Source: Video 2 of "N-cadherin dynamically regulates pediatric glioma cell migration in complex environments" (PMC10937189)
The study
The authors place spheroids of patient-derived pediatric high-grade glioma cells on different substrates, let cells migrate outward, and compare cells at the migration front (called leaders) with cells behind them (followers), asking what adhesion molecules and signalling do in each.

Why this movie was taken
To follow the positions of cells marked at the front. PBT-05 human glioma cells express histone H2B fused to Dendra2, a nuclear label that is green until converted to red by 405 nm light. Leader nuclei were photoconverted after about 24 h of migration on neurons or 6 h on laminin; unconverted nuclei stay green. Left panel: coculture with mouse cerebellar neurons, which do not carry the H2B-Dendra2 label. Right panel: laminin coating. No genetic depletion or drug treatment is mentioned for this movie. Spinning disk confocal, one frame every 15 min; printed clock (h:min) runs 00:00 to 15:45. Scale bar 20 µm.

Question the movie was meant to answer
Where are the marked cells relative to unmarked cells over time, on each substrate?

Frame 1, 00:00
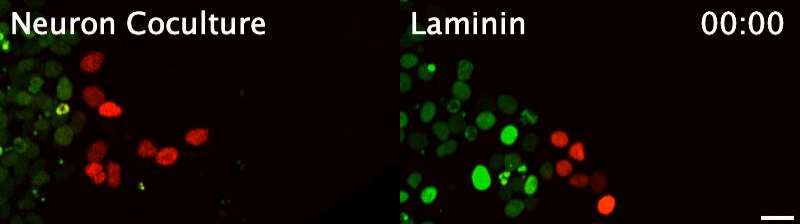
Patient-derived glioma cells are leaving a spheroid and invading outward, and the experiment asks whether those at the front keep that position or trade places with cells behind. Migrating cells pull on their substrate through adhesion receptors while contacts with neighbours can hold them together as a stream. Laminin offers mainly a matrix ligand, typically bound by integrins; neurons also offer living cell surfaces and neurites, so adhesion and rank-keeping could differ. The mouse neurons are unlabelled, so the dark area ahead of the glioma cells in the coculture is probably not empty.

H2B-Dendra2 sits in chromatin, and its photoconversion is irreversible, so converted nuclei carry a record of having been leaders at time zero. It marks history, not a lasting cell type; division and new H2B synthesis will gradually dilute it.

At the start, leaders and followers are well separated on both substrates. On neurons, about nine converted nuclei border a dense follower mass, three of them well ahead in a loose file. On laminin, about six line the edge close to more loosely spaced followers. Follower brightness varies, probably from uneven reporter expression and focal depth, and small bright fragments among them are probably debris from dying cells. One frame cannot show speed or exchange.

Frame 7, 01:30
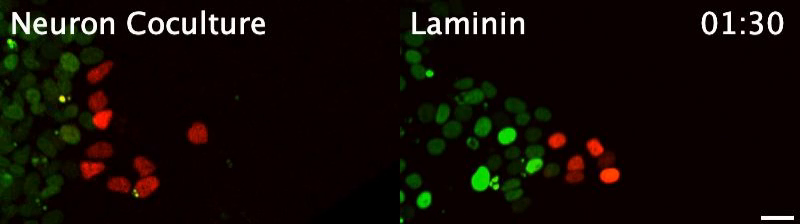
Leaders keep the front on both substrates, but they rearrange more than they advance. On neurons, the foremost cell barely moves forward while the two behind it shift sideways and partly back, the nearer by roughly 20 µm, so the loose file breaks up and the tip cell is left alone. Adhesions were probably reset or traction redirected, perhaps along unseen neurites. Nuclei stretch and change outline, one briefly becoming bar-like, which suggests cytoskeletal or confinement forces. No follower passes the nine leaders.

On laminin, the six leaders reshuffle locally: one near the front advances about 10 µm and the lowest moves sideways toward it. Meanwhile three followers divide, their chromatin aligning into metaphase plates and separating into daughters by about 00:45. One irregular nucleus at the start was therefore already mitotic. One pair of daughters settles close to the rearmost leader, so proliferation as well as migration adds unconverted cells near the front.

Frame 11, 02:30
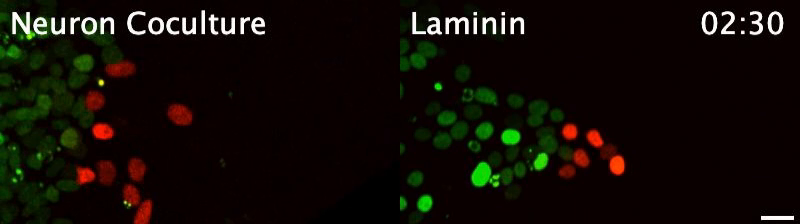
Leaders on neurons keep breaking up as a file, and being in front does not commit a cell to moving outward. The isolated tip cell stays put at first, then turns and slides sideways and back, losing roughly 10 µm of its lead, with its nucleus lengthening as it goes. Meanwhile the leader at the far side of the follower mass pushes about 12 µm outward, and the two lowest leaders travel one behind the other along the margin, their nuclei elongating. Such divergent paths suggest each cell repolarises on its own, perhaps on differently oriented neurites or by contact with neighbours, neither visible here. All nine leaders still lie at or ahead of the follower edge.

On laminin, leaders and followers stay packed. The tip leader shifts only about 7 µm, mostly sideways, while the rearmost leader slips back slightly. A nucleus with faint converted signal, probably an only partly photoconverted cell from just behind them, moves up between the rear leaders. Clearly unmarked followers stay behind, so this is local reshuffling rather than overtaking.

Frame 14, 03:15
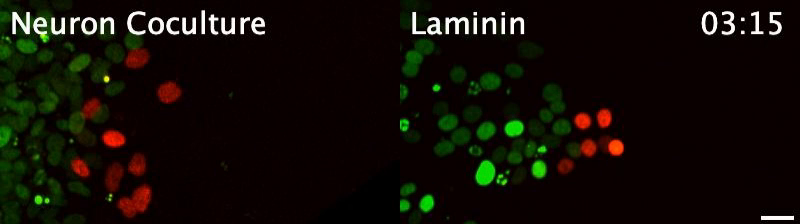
Leaders on neurons keep repolarising and the front is becoming permeable. The tip cell slides another 15 µm or so sideways and back, slowing as its nucleus rounds up. The leader at the far side of the mass pushes about 10 µm outward, then stalls, so their separation shrinks. Followers now occupy spaces beside and beyond one rear leader, which has scarcely moved: leaders no longer form an unbroken edge. The two lowest leaders converge until their nuclei touch and apparently overlap, so contact does not immediately make them separate.

On laminin, most leaders shift sideways in the same direction by about 6–13 µm while followers farther back barely move. This suggests local coupling through contacts, or a shared polarity. The partly converted cell travels with them, ahead of the rearmost leader, but the tip remains theirs. Behind them, a bright follower separates from a small chromatin fragment. That fragment already lay apart from it at 00:00 and then overlapped its nucleus, which is smooth again now, so this is not a fresh nuclear bud; apoptotic debris or a body held by the same cell is likelier.

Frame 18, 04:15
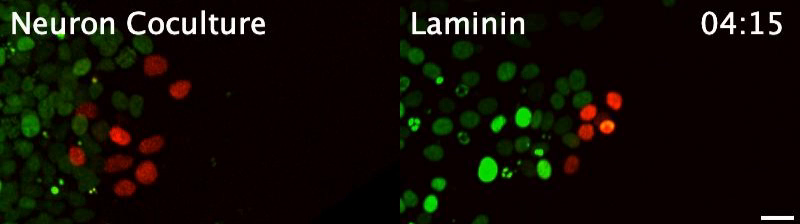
On laminin the leaders compact and swap the tip among themselves while followers catch up. The former tip cell slides about 11 µm sideways and back, and another leader takes the foremost place with almost no net advance of the front. Two or three followers on that flank move about 15–20 µm in the same direction, one drawing up beside a leader, which suggests a shared polarity or contact coupling. The retreating leader's nucleus shrinks by about a fifth, and from 03:45 its unconverted H2B gathers into a bright crescent around a darker hollow. Its total unconverted signal hardly changes, so the cell's own chromatin is probably condensing, before division or in stress or early death; overlap with the dim neighbour would not explain it.

On neurons, the stalled far-side leader resumes outward movement (about 12 µm) and the tip cell stops retreating and regains about 7 µm, so pauses are reversible. The two touching leaders come apart by 03:30 and travel sideways along the margin, so their contact was transient. A pair of followers moves into the gap ahead of the slow rear leaders, so individual leaders are overtaken even as other leaders retain the outermost positions.

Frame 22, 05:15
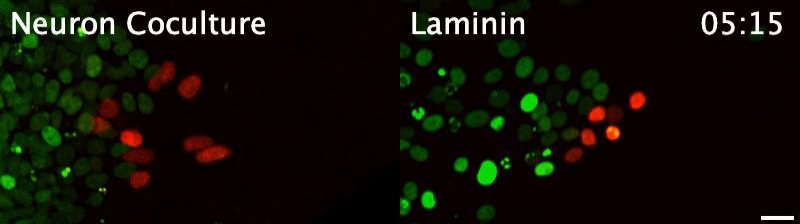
Leaders on neurons switch from reshuffling to fast outward invasion, and the tip changes hands within the leader group. Two lower leaders leave the margin side by side, covering about 30 and 40 µm. Most of that comes after 04:45, when their nuclei stretch along the direction of travel, and both pass the former tip cell, which gains only about 7 µm. Their shared path and elongation suggest strong polarity along a common track, perhaps a neurite bundle, though neurons are unseen. The other leaders also move outward more modestly. One slow rear leader drops out of view at 04:30, and a converted nucleus then emerges among followers about 25 µm away beside another leader. If it is the same cell, it passed above or below the others, and a lost rank is recoverable.

On laminin, the tip leader breaks away by about 14 µm while the others move only 4–6 µm. Flanking followers advance 8–18 µm but stay behind it. The bright, compact leader nucleus stays bright after separating from its dim neighbour, so overlap does not explain it. It forms no metaphase plate over the hour, making stress or early death likelier than imminent division, though it still moves.

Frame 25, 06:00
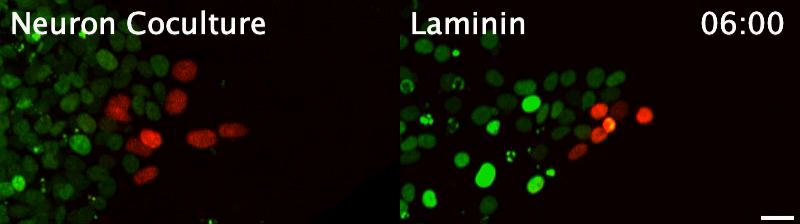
Leaders on neurons exchange positions directly, apparently by sliding past one another. The two outermost cells merge into one nuclear outline by 05:45, then separate in single file. The dimmer, formerly trailing nucleus seems to have moved about 20 µm outward to take the tip, while the brighter one fell back and sideways by about 10 µm. Identity is inferred from brightness and path through the overlap. This exchange weakens the idea of a joint run along one track: contact may have reoriented one cell, or they may have crawled over each other. Similarly, the far-side leader advances about 14 µm and passes the former tip cell, which slips back. The two slow rear leaders now overlap, and a brighter leader beside them advances about 11 µm.

On laminin, the tip leader stalls after its breakaway, drifting mainly sideways. The bright, compact leader retreats among its neighbours without dividing or fragmenting. A flanking follower moves about 12 µm, drawing level with second-rank leaders, but converted cells keep the tip on both substrates.

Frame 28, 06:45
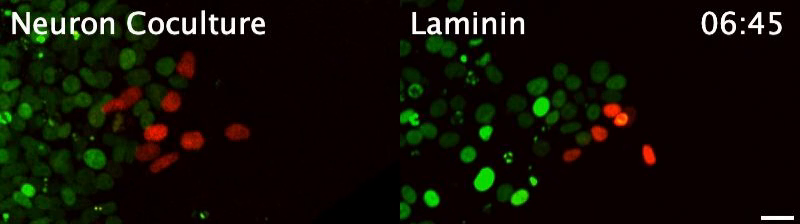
Leadership on laminin means being ahead, not heading outward: the isolated tip leader turns and runs about 24 µm sideways with almost no outward gain. It speeds up from about 5 to 14 µm per frame, and its nucleus elongates along the new path. Having lost contact with its neighbours, it may be repolarising on its own, since the coating probably offers no directional track. Behind it, three leaders, including the bright compact one, edge outward about 7–9 µm, while the rearmost slips back. The partly converted cell slots between rear leaders, then partly withdraws. Farther back, a follower condenses its chromatin, forms a metaphase plate at 06:30 and reaches anaphase at 06:45. The compact leader again forms no plate, but its renewed movement weakens the case for death.

On neurons, the tip cell gains about 7 µm, then gives back roughly half. The second cell retreats about 6 µm and its nucleus rounds, so the earlier burst has ended. The lowest leader advances about 13 µm, and the overlapping slow pair draws out end to end. No follower takes the tip on either substrate.

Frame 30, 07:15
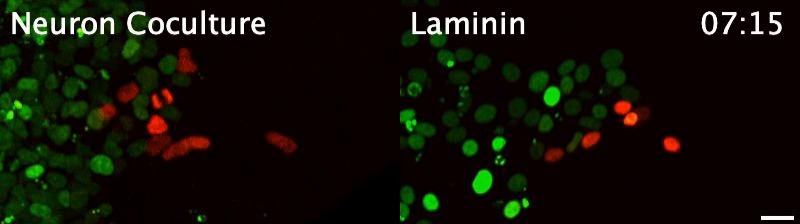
A leader on neurons divides, so leaders are not out of the cell cycle. The mother is the cell that held the tip at the start and has since fallen back beside the follower margin. It condenses its chromatin into a metaphase plate by 07:00 and reaches anaphase by 07:15, its two sets about 7 µm apart. Both daughters should inherit converted H2B, so marked nuclei will increase by division, each with about half the label. The mother barely moves, as expected if mitosis suspends migration.

The present tip cell does the opposite: its nucleus stretches and it runs about 27 µm outward at a steady pace, reversing its earlier stall. Behind it, the lowest leader moves about 11 µm to line up with the second cell, and the slow rear pair separates.

On laminin, the tip leader ends its sideways run. Its nucleus pivots first, then the cell moves outward, gaining about 14 µm overall. Two leaders, including the compact one, edge outward about 6 µm, while the rearmost retreats about 11 µm. The partly converted cell between rear leaders narrows as if squeezed. Leaders still hold both tips.

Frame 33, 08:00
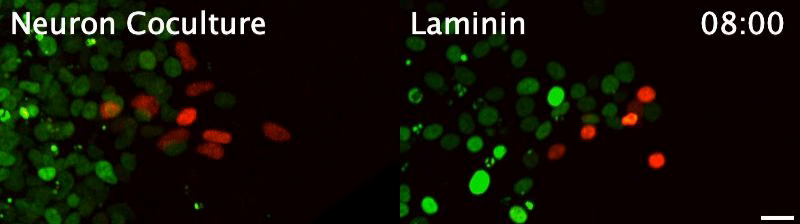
Followers now break into leader territory on both substrates, so the front is permeable even while a converted cell keeps the tip. On neurons, a dim follower threads between leaders, its nucleus lengthening by 07:30, and travels almost 30 µm; by 08:00 only the tip cell is farther out. On laminin, another dim follower advances about 17 µm, almost drawing level with the tip leader.

The tip cells help close these gaps. On neurons, the tip cell rounds and retreats about 11 µm until 07:45, then stretches and regains about 7 µm, while the two cells behind it slide past each other until side by side. On laminin, the tip leader moves back and sideways about 14 µm, and a second-rank leader advances about 16 µm. The compact leader's nucleus pushes out a bright lobe at 07:30–07:45, partly drawn back by 08:00, so its condensed chromatin is uneven.

The divided leader's daughters decondense their chromatin by 07:45 and diverge: one elongates and travels nearly 20 µm outward, while the other draws back and apparently overlaps a rear leader. Shared leader ancestry therefore does not fix direction; the division axis, neighbours or substrate may.

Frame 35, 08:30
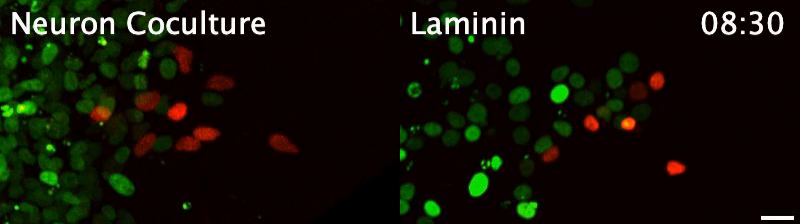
Followers lose the ground they had gained on both substrates, so the overtaking was reversible. On neurons, the follower that threaded through the leaders falls back about 7 µm, while the outward daughter of the divided leader advances another 13 µm and passes it. The tip cell gains about 8 µm, its nucleus tapering to an outward point. Five other leaders retreat about 6–18 µm with nearby followers. A debris particle also drifts back about 7 µm, so the cells may partly be carried by a tugged neurite mat rather than all repolarising. Some cells go outward, so this is not simple drift.

On laminin, the intruding follower retreats about 6 µm. The tip leader first slips back about 7 µm, then runs almost 20 µm outward in 15 min, its nucleus becoming wedge-shaped: a sharp reversal of polarity. The compact leader draws its chromatin lobe back in, so its nucleus has not broken up, and it still shows no sign of dividing.

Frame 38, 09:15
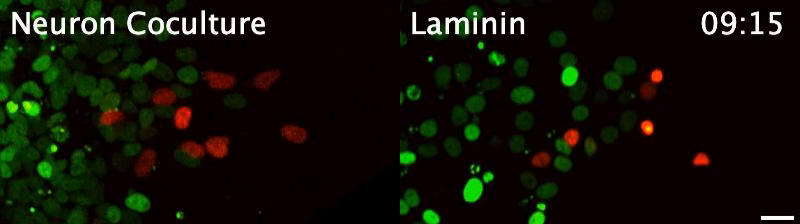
Direction reverses again. On neurons, the leaders that had been falling back now mostly advance, led by the divided leader's outward daughter, with the far-side leader behind it. Both elongate and travel in file, about 25–27 µm outward, mostly after 08:45. A dim follower keeps company with them, gaining about 14 µm and staying behind the front one. The debris particle drifts about 6 µm, mainly sideways, so carriage by the mat cannot explain this advance; a shared track or mutual contact might. The tip cell gains about 11 µm by 08:45, then stalls, rounds its nucleus and slips back. Behind these cells, a follower goes from metaphase at 08:30 to anaphase at 08:45, adding unconverted cells near the front.

On laminin, the tip leader runs about 35 µm outward by 09:00, then recoils about 20 µm in 15 min as its nucleus becomes dome-shaped, perhaps through adhesion release and retraction. Behind it the group pulls apart: the compact leader moves out about 12 µm, while a rear leader and the intruding follower drift back. Another front leader stays put as its nucleus shrinks and brightens, without visible mitosis.

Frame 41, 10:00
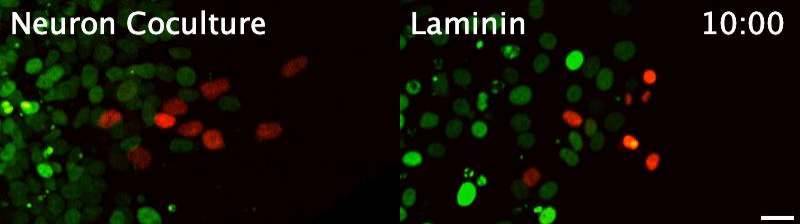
The tip on neurons returns to the lineage that held it at the start. The former tip cell retreats steadily, about 15 µm, while the outward daughter of the original tip cell, its nucleus elongated, runs about 18 µm outward and is ahead by 09:45. A lineage can thus lose the lead, divide and regain it. The far-side leader and the accompanying follower stall or slip back, so any shared track or contact did not keep them together. Nearer the mass, one leader passes another as that cell falls back about 10 µm. Debris drifts back only about 5 µm, so mat movement cannot explain the whole retreat.

On laminin, a dim front leader divides: chromatin condenses at 09:30, forms a plate at 09:45 and separates by 10:00. Dividing does not require leaving the front. Its bright, compact neighbour stays rounded without mitosis. The tip leader recoils, pauses, then recoils again, losing about 30 µm overall and nearly all its lead. In the other compact leader, the unconverted signal concentrates in a bright focus at the nuclear edge while its total stays similar, so the focus is probably the cell's own condensed chromatin, although an inclusion remains possible.

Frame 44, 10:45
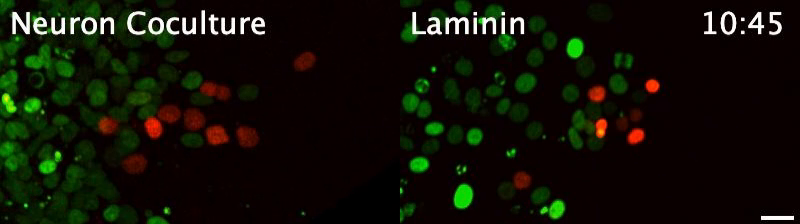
Leaders contract back into the group on both substrates, and the tip on laminin changes hands by default. There the tip leader retreats and slides sideways about 18 µm, leaving the compact, rounded leader foremost although it barely moves. The leader with the bright focus withdraws about 19 µm among unconverted cells, carrying the focus with it, which suggests an attached fragment or inclusion. Another leader moves about 20 µm outward and sideways, so this is not wholesale retraction. The divided leader's daughters decondense by 10:15 but stay paired, unlike those on neurons. A follower near the front condenses its chromatin by 10:30 and reaches anaphase at 10:45.

On neurons, the tip cell gains about 6 µm, then stalls. The former tip cell falls back another 13 µm, slowing as it nears a neighbour, while a dim follower advances about 11 µm and draws level with it. Debris shifts only about 3 µm, favouring active cell movement. One far-side leader's nucleus becomes two-lobed without a visible metaphase plate, perhaps through squeezing or overlap.

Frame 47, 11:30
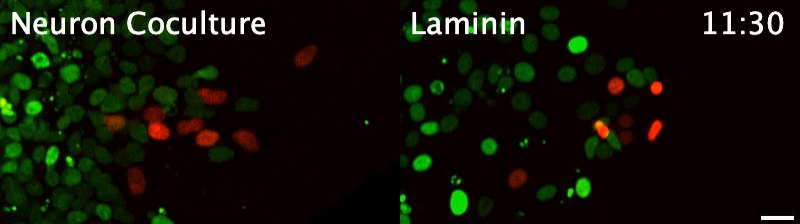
Followers press into the front by migration on neurons and partly by division on laminin. On laminin, the anaphase follower's daughters decondense by 11:00 and part around a neighbouring nucleus. One ends about 19 µm outward from the mother's position, against the compact tip leader and almost level with it. That leader stays rounded and gains only about 2 µm, while the former tip leader moves out about 12 µm to draw level, its nucleus then elongating. The leader with the bright focus jumps back and sideways about 15 µm, then returns. The focus swings round its nucleus but never detaches, and the nucleus looks ring-like at 11:15, so this may be a damaged nucleus moved by neighbouring cells.

On neurons, a follower travels about 19 µm outward, apparently sliding under or over a leader at 11:15, and passes it as that leader slips back 6 µm. The tip cell wavers without net gain. The two-lobed nucleus becomes a single elongated one by 11:00, favouring transient squeezing over division.

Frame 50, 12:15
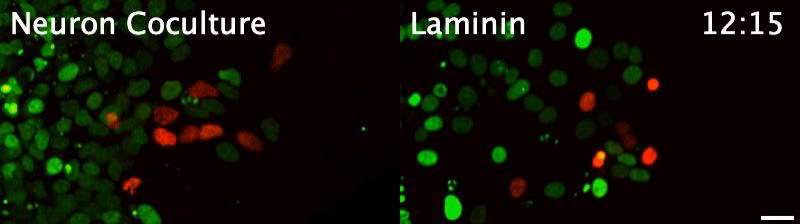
Followers nearly take the front on neurons, helped by a collapsing leader. The tip cell retreats about 14 µm, accelerating from 1 to 9 µm per frame, and its nucleus stretches, then swings sideways as the cell turns. Meanwhile a dim follower travels about 20 µm outward and sideways, passes the second leader and ends about 6 µm behind the tip. Debris moves only 3–4 µm, so these are mostly active movements. The lowest leader's chromatin becomes clumped and irregular by 12:15, probably prometaphase, though early death remains possible. Among the rear leaders, a ring-like nucleus or fragment breaks into specks, probably a dying cell.

On laminin, one flank moves together: two followers go about 23–26 µm outward and sideways, stopping just behind a front leader that slides about 15 µm the same way. Contact coupling is plausible. Yet another leader retreats about 20 µm, mostly after 11:45, and the follower daughter beside the tip withdraws about 15 µm. The compact leader keeps the tip without advancing.

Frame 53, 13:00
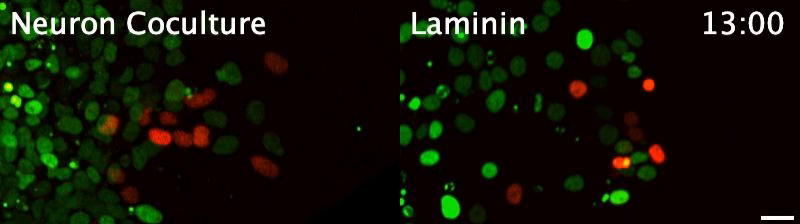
Leaders on neurons proliferate in parallel just behind the front. The lowest leader's clumped chromatin was prometaphase, not early death: its sister sets are apart by 12:30. A second leader near the mass forms a plate at 12:30, and its chromatin sets stand about 14 µm apart at 12:45. All four daughters decondense by 13:00 without moving outward, so converted nuclei gain number but not ground.

Ahead of them, the tip cell slips back about 6 µm and rounds, then regains about half. The second leader runs roughly 18 µm, mostly sideways, while another dim follower advances about 21 µm outward and sideways. The foremost follower hardly advances yet is almost level with the tip, so converted cells now lead only marginally.

On laminin, the compact leader retreats and partly recovers, letting the former tip leader become foremost again by 12:45. A follower just behind them divides, probably keeping unconverted cells close to the front. The leader with the bright focus moves about 13 µm outward, mostly after 12:45, as nucleus and focus turn together, which supports attachment.

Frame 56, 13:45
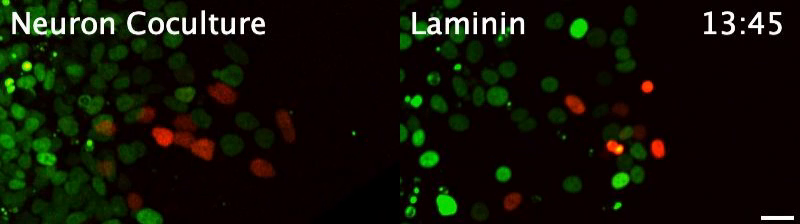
Leaders on neurons widen their slim lead, though more by crossing the front than by invading forward. The far-side tip cell runs about 38 µm sideways but only about 5 µm outward, mostly after 13:15, and its nucleus elongates along that path. The two foremost followers fall back about 5 µm, so its lead grows from about 2 to 13 µm. Contact repulsion is possible, but debris drifting back about 3 µm suggests that mat movement contributes. Behind them, one leader advances about 13 µm. Two converted nuclei near the mass, probably recent sisters, separate as one moves outward about 11 µm.

On laminin, the leader tip holds without advancing. A follower touches it at 13:30, then withdraws about 6 µm as neighbouring followers and the leader with the bright focus also draw back or sideways, suggesting contact-coupled retraction. The focus turns with its nucleus. The chromatin fragment that has travelled with a bright follower stays close until 13:30, then trails about 15 µm behind, so any link between them is loose. The divided leader's paired daughters, apparently, now move from about 11 to 17 µm apart.

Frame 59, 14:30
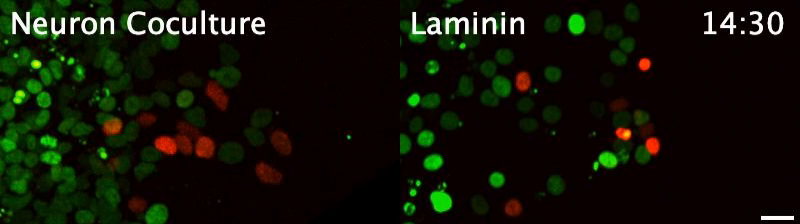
Leaders on neurons hold the front without invading further. The tip cell slows its sideways run to about 10 µm, mostly by 14:15, and slips back about 2 µm as its nucleus rounds. Debris drifts back about 3 µm, so carriage by the mat could explain that slip. Behind it, two followers overlap at 14:15 and apparently swap rank, but the leaders' 12–13 µm lead is unchanged.

On laminin, one leader abandons the forward group, running about 34 µm back among followers, fastest between 14:00 and 14:15. The tip leader drifts back slightly as a follower touches it again, and the compact leader slides sideways about 14 µm. A partially converted cell moves up about 13 µm, drawing nearly level with a dim leader. One follower's nucleus becomes clumped and speckled, either entering mitosis or fragmenting in death. The chromatin fragment trailing the bright follower moves with it again and closes to about 8 µm, so the two are probably linked.

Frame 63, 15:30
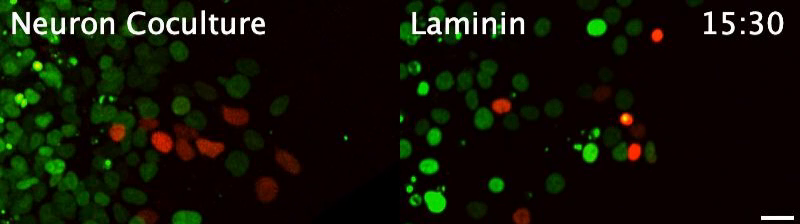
Unconverted cells close on the front, on neurons by active migration. There, a dim follower breaks from its overlapping neighbour and travels about 14 µm, mainly outward after 14:45, cutting the tip leader's advantage from about 13 to 4 µm. Another leader moves about 12 µm outward and 14 µm sideways, while the tip cell moves about 13 µm mostly sideways, fastest at the end as its nucleus lengthens. Debris shifts back about 2 µm, so mat movement does not explain these advances.

On laminin, the partially converted cell slides about 20 µm sideways round the former tip leader by 15:00, and at 15:15 is foremost by about 12 µm. It then recoils about 8 µm; the compact leader, having run mostly sideways, regains a slim lead. The former tip leader retreats about 12 µm.

A clumped chromatin mass beside the bright follower breaks into pieces without forming a plate, favouring death. The older fragment accompanies that follower's 11 µm retreat, supporting linkage.

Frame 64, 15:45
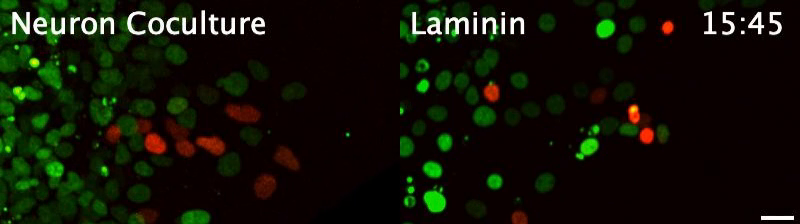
A follower takes the tip on neurons in this last interval, the first time an unconverted cell is foremost there. It runs about 12 µm, half outward and half sideways, with its nucleus elongated, while the tip leader slips back about 1 µm. The follower ends about 4 µm ahead. Debris shifts only 1–2 µm, so this is mostly active migration. Earlier overtakings reversed, and the movie ends before this one can be tested.

On laminin, the front group shifts sideways together: the former tip leader, the partially converted cell and an adjacent follower each move about 13 µm, and that follower's nucleus flattens. Cells farther back hardly move, so contact coupling is plausible. The compact leader keeps its 3 µm lead. The leader with the focus stretches into a two-lobed nucleus, focus still attached, while the leader among followers retreats further.

Overall, some former leaders stay at the front on both substrates, but rank is fluid: on neurons only four of the nine foremost nuclei are converted, against all nine at the start, and on laminin two of the six leaders lie about 90 and 105 µm behind the tip.

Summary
Patient-derived glioma cells invade here as a loose crowd of individually repolarising cells, and converted H2B-Dendra2 records which were once in front. Leaders advanced in bursts separated by stalls, turns and retreats. On neurons, two ran 30–40 µm outward by 05:15 and overtook the original tip cell. That cell fell back and divided at 07:15, and one daughter regained the tip by 09:45 and stayed the foremost converted cell to the end. On laminin, a tip cell ran about 35 µm outward by 09:00, then lost nearly all its lead by 10:00. The fronts gained roughly 55 µm on neurons and 40 µm on laminin overall, with little net gain after 08:30. Debris ahead of the neuron front, however, drifted back toward the spheroid at about 2–4 µm/h throughout, and particles on either side converged. The mat was therefore probably being drawn in, and cells advanced farther over it than their positions show. Followers meanwhile filled in by migration and division, threading among leaders by 08:00 and again after 11:00. Leaders divided too: on neurons at 07:15 and 12:30–12:45, on laminin at 10:00. Traction through adhesions, contact with neighbours and, in coculture, neurites probably shaped these movements, but none was labelled.

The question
Partly answered. At 00:00, marked cells form the front on both substrates. On neurons, they keep the tip until 15:30 while followers increasingly mix among them (08:00, 12:15); at 15:45 an unmarked cell is about 4 µm ahead, and only four of the nine foremost nuclei are marked, down from all nine. On laminin, marked cells hold the tip except at 15:00–15:15, when a partially converted cell leads, yet two of the six leaders end about 90 and 105 µm behind the tip. Leaders thus tend to supply the foremost cells without fixed rank. The movie cannot establish a substrate difference: there is one small field each, leaders were marked after 24 h or 6 h, some cells were partially converted, and divisions complicate tracking.

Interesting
1. Nuclei are longer in fast-moving cells on neurons (median length-to-width ratio about 1.6 in the fastest quarter of steps, 1.3 in the slowest), but hardly so on laminin. This could reflect squeezing or guidance along neurites. The association is modest and weak within single cells; its cause is unknown. Test: image actin, adhesions and labelled neurites together, then perturb myosin.

2. Leaders divide within the front group, and division need not end leadership: a daughter of the first neuron tip cell became the tip (07:15–09:45) while its sister fell back. Sisters stayed paired longer on laminin (10:00–10:45). Division is certain; a substrate effect is speculative from so few cases. Test: track many sister pairs with a cell-cycle reporter, and block division to measure its contribution to the front.

3. One laminin leader's nucleus shrinks by about 40% from its starting area, its unconverted signal gathering into a crescent at 03:45 and later into a bright focus that turns with the nucleus to 15:45. Total unconverted signal stays roughly constant through 10:15, so condensation of its own chromatin is likelier than debris taken up from an unconverted cell. Whether it is dying, damaged or merely compact is unknown, since it keeps moving. Test: combine a caspase reporter with nuclear-envelope and membrane labels, and vary the 405 nm dose.

